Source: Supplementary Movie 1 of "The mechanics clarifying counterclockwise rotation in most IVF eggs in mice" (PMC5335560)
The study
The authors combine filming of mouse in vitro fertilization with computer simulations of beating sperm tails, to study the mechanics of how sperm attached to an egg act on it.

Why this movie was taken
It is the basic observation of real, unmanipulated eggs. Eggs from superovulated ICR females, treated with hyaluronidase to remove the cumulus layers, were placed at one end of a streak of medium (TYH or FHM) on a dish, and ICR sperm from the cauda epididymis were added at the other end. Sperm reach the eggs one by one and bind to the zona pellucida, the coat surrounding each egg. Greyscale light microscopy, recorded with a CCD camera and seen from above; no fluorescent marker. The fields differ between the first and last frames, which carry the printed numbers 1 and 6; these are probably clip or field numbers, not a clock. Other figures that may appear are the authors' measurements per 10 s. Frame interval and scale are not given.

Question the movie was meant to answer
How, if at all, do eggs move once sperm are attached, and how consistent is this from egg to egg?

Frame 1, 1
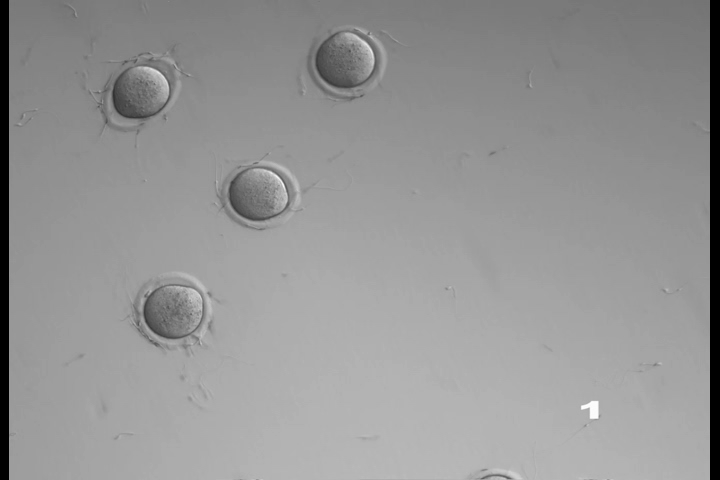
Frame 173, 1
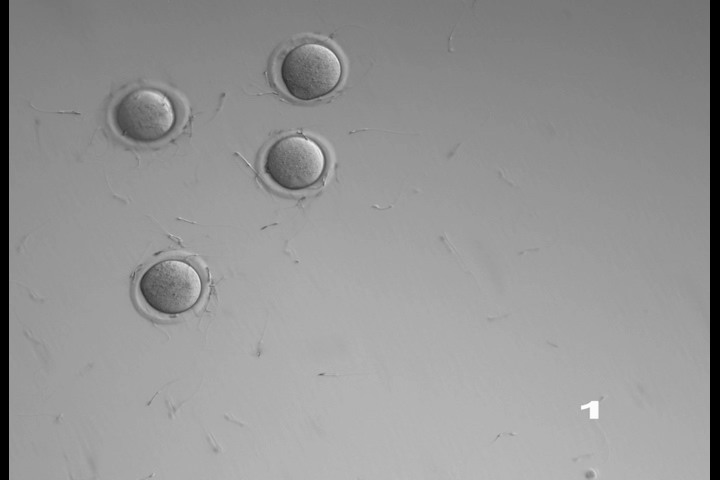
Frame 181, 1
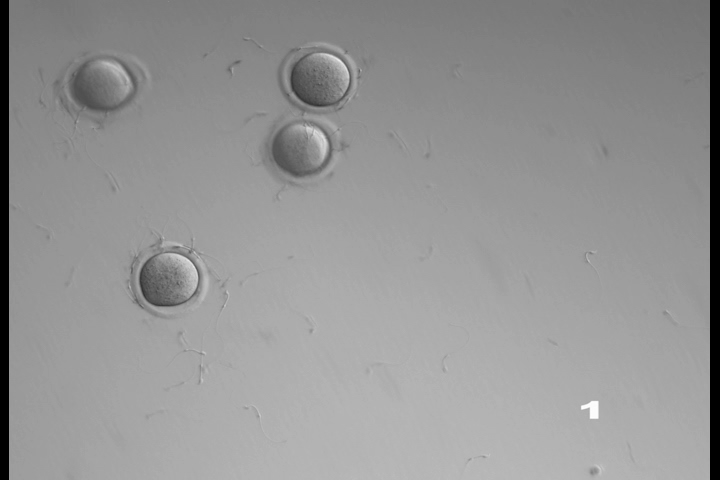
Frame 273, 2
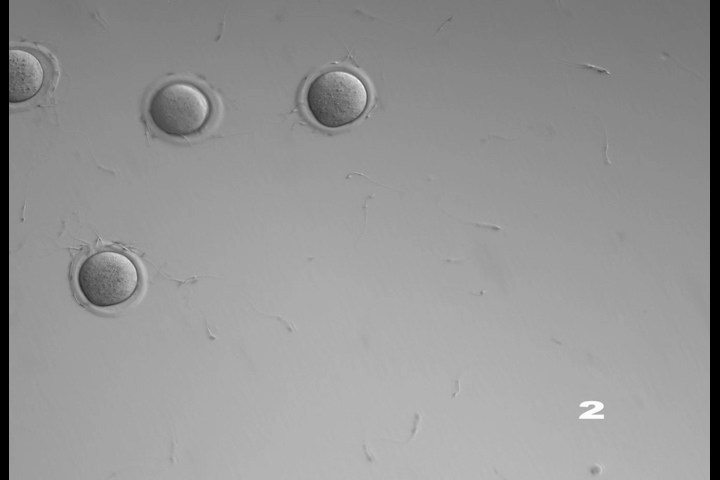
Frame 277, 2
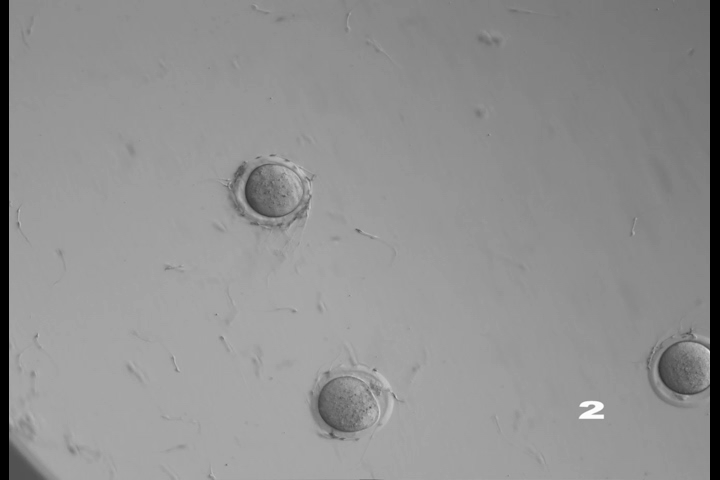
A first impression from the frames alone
Counterclockwise spin is strongly favoured, although every egg has a different sperm arrangement. Seen: by my scoring, more than twenty eggs turn mainly counterclockwise and only four turn clockwise for long, with a fragmented egg partly so. Random tail placement alone should give no preferred sense. Inference: a chiral element is needed, such as tail-beat handedness, a common head or tail tilt on the zona, or the dish breaking up-down symmetry. The clips may have been selected, there is no sperm-free control, and a mirrored image would invert the sense.

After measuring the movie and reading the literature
Sperm-covered mouse eggs mostly spin counterclockwise
In this movie 25 of 29 mouse eggs lying on a dish with sperm attached had a net counterclockwise turn seen from above; this is real, but it is the source paper's own headline result, down to its title.

When sperm bind the coat of a mouse egg, their beating tails turn the whole egg. In this movie 25 of 29 measurable eggs had a net counterclockwise turn and 4 a clockwise one (p = 1e-4). Tests that would establish the cause could not be run: there are no sperm-free eggs, no immotile sperm and no altered tail beat in either real-egg movie, and selection of clips cannot be judged.

The count survives the checks available. Leaving out slow turners gives 21 of 24, and all six field means are counterclockwise. Opposite senses occur side by side in fields 4, 5 and 6, which speaks against a common swirl of the medium. Some measurements run the other way. After the cuts, four counterclockwise eggs briefly turned clockwise and one clockwise egg turned back, though no net sign changed. One egg in field 4 reversed. The fragmented egg gave no clear answer, and net turns near zero carry little weight because the method is undefined for a still egg.

The second real-egg movie provides the contrast. Eggs injected with oil float to the upper surface, and there five of five tracked eggs turned clockwise, by 307 to 392 degrees; three are joined, so this is three independent units. The side on which the surface lies therefore matters. What makes the torque handed is not seen.

The first reader offered tail handedness, head tilt or the dish as alternatives. A dish is not itself handed, so a handed element and broken up-down symmetry are both needed. The authors propose right-handed helical tail beats plus hindrance of downward tails. Their model gives 82% counterclockwise with the floor constraint and 49% against 35% clockwise without it, so even the unconstrained model leans slightly, although the text calls it not skewed. A shared head tilt would also reverse for floated eggs and remains open.

None of this is new. The source paper's title announces counterclockwise rotation. Its Figure 1 reports 32 of 38 eggs with its own binomial test, and its Supplemental Figure 2 prints a signed rate beside the eggs of this movie. My signs agree with all 27 labelled eggs I could match, and the amounts correlate at 0.90. Figures 2, 3 and 4 give the model, occasional reversals and the floated-egg reversal. The paper also cites earlier hamster and human work with the same sense. Searches found no closer separate paper. The observation is confirmed and already published.

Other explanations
(1) Common head or tail tilt on the zona supplies the handedness: would also reverse at the upper surface, so Movie 6 does not exclude it; not measurable at this resolution; about 12% as a major contributor. The model's frozen-binding-angle run lowers speed by only about 10%, which does not test tilt. (2) Mirrored or selected clips: paper states view from above and reports 32/38 CCW in 7 experiments; selection not testable from the movie; about 5%. (3) Bulk flow: fields 4, 5 and 6 contain both senses at once; about 2%. (4) Chance or pixel artefact: p = 1e-4, and the same measure finds clockwise eggs in both movies; <1%. (5) Contact gearing between neighbours: would give opposite senses, not a common one (inference); <1%.

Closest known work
PMC5335560 (source; opened): same observation in the same movie, same kind of test and explanation; nothing is left as new. It says earlier papers reported CCW rotation of zona-free hamster eggs with hamster or human sperm (its refs 2, 3; not opened) and that an earlier theory predicted random direction (its ref. 1; not opened). PMC9040664 (opened at matching words): egg rotation by zona-bound sperm, no direction bias in the passage. PMC6023239 (not opened; abstract opening): free mouse sperm roll alternately clockwise and CCW, a caution for the assumed single handedness.

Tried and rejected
First tracker lost eggs in fields 1-3 and was replaced. Egg 6-8, and the fragmented egg before the cut (3a-3), lay at the image edge and were not measured. The de-rotated montage was stable for 5a-6 but not for 5a-5, whose measured angle is too small; direction was read from its bright spot. First Movie 6 run: the track called C jumped off its egg, so checks were replaced by a clean five-egg run. In that run eggs D and E had opposite steps 19% and 17% of the time. Bulk flow, mirroring, chance and gearing were judged unlikely.

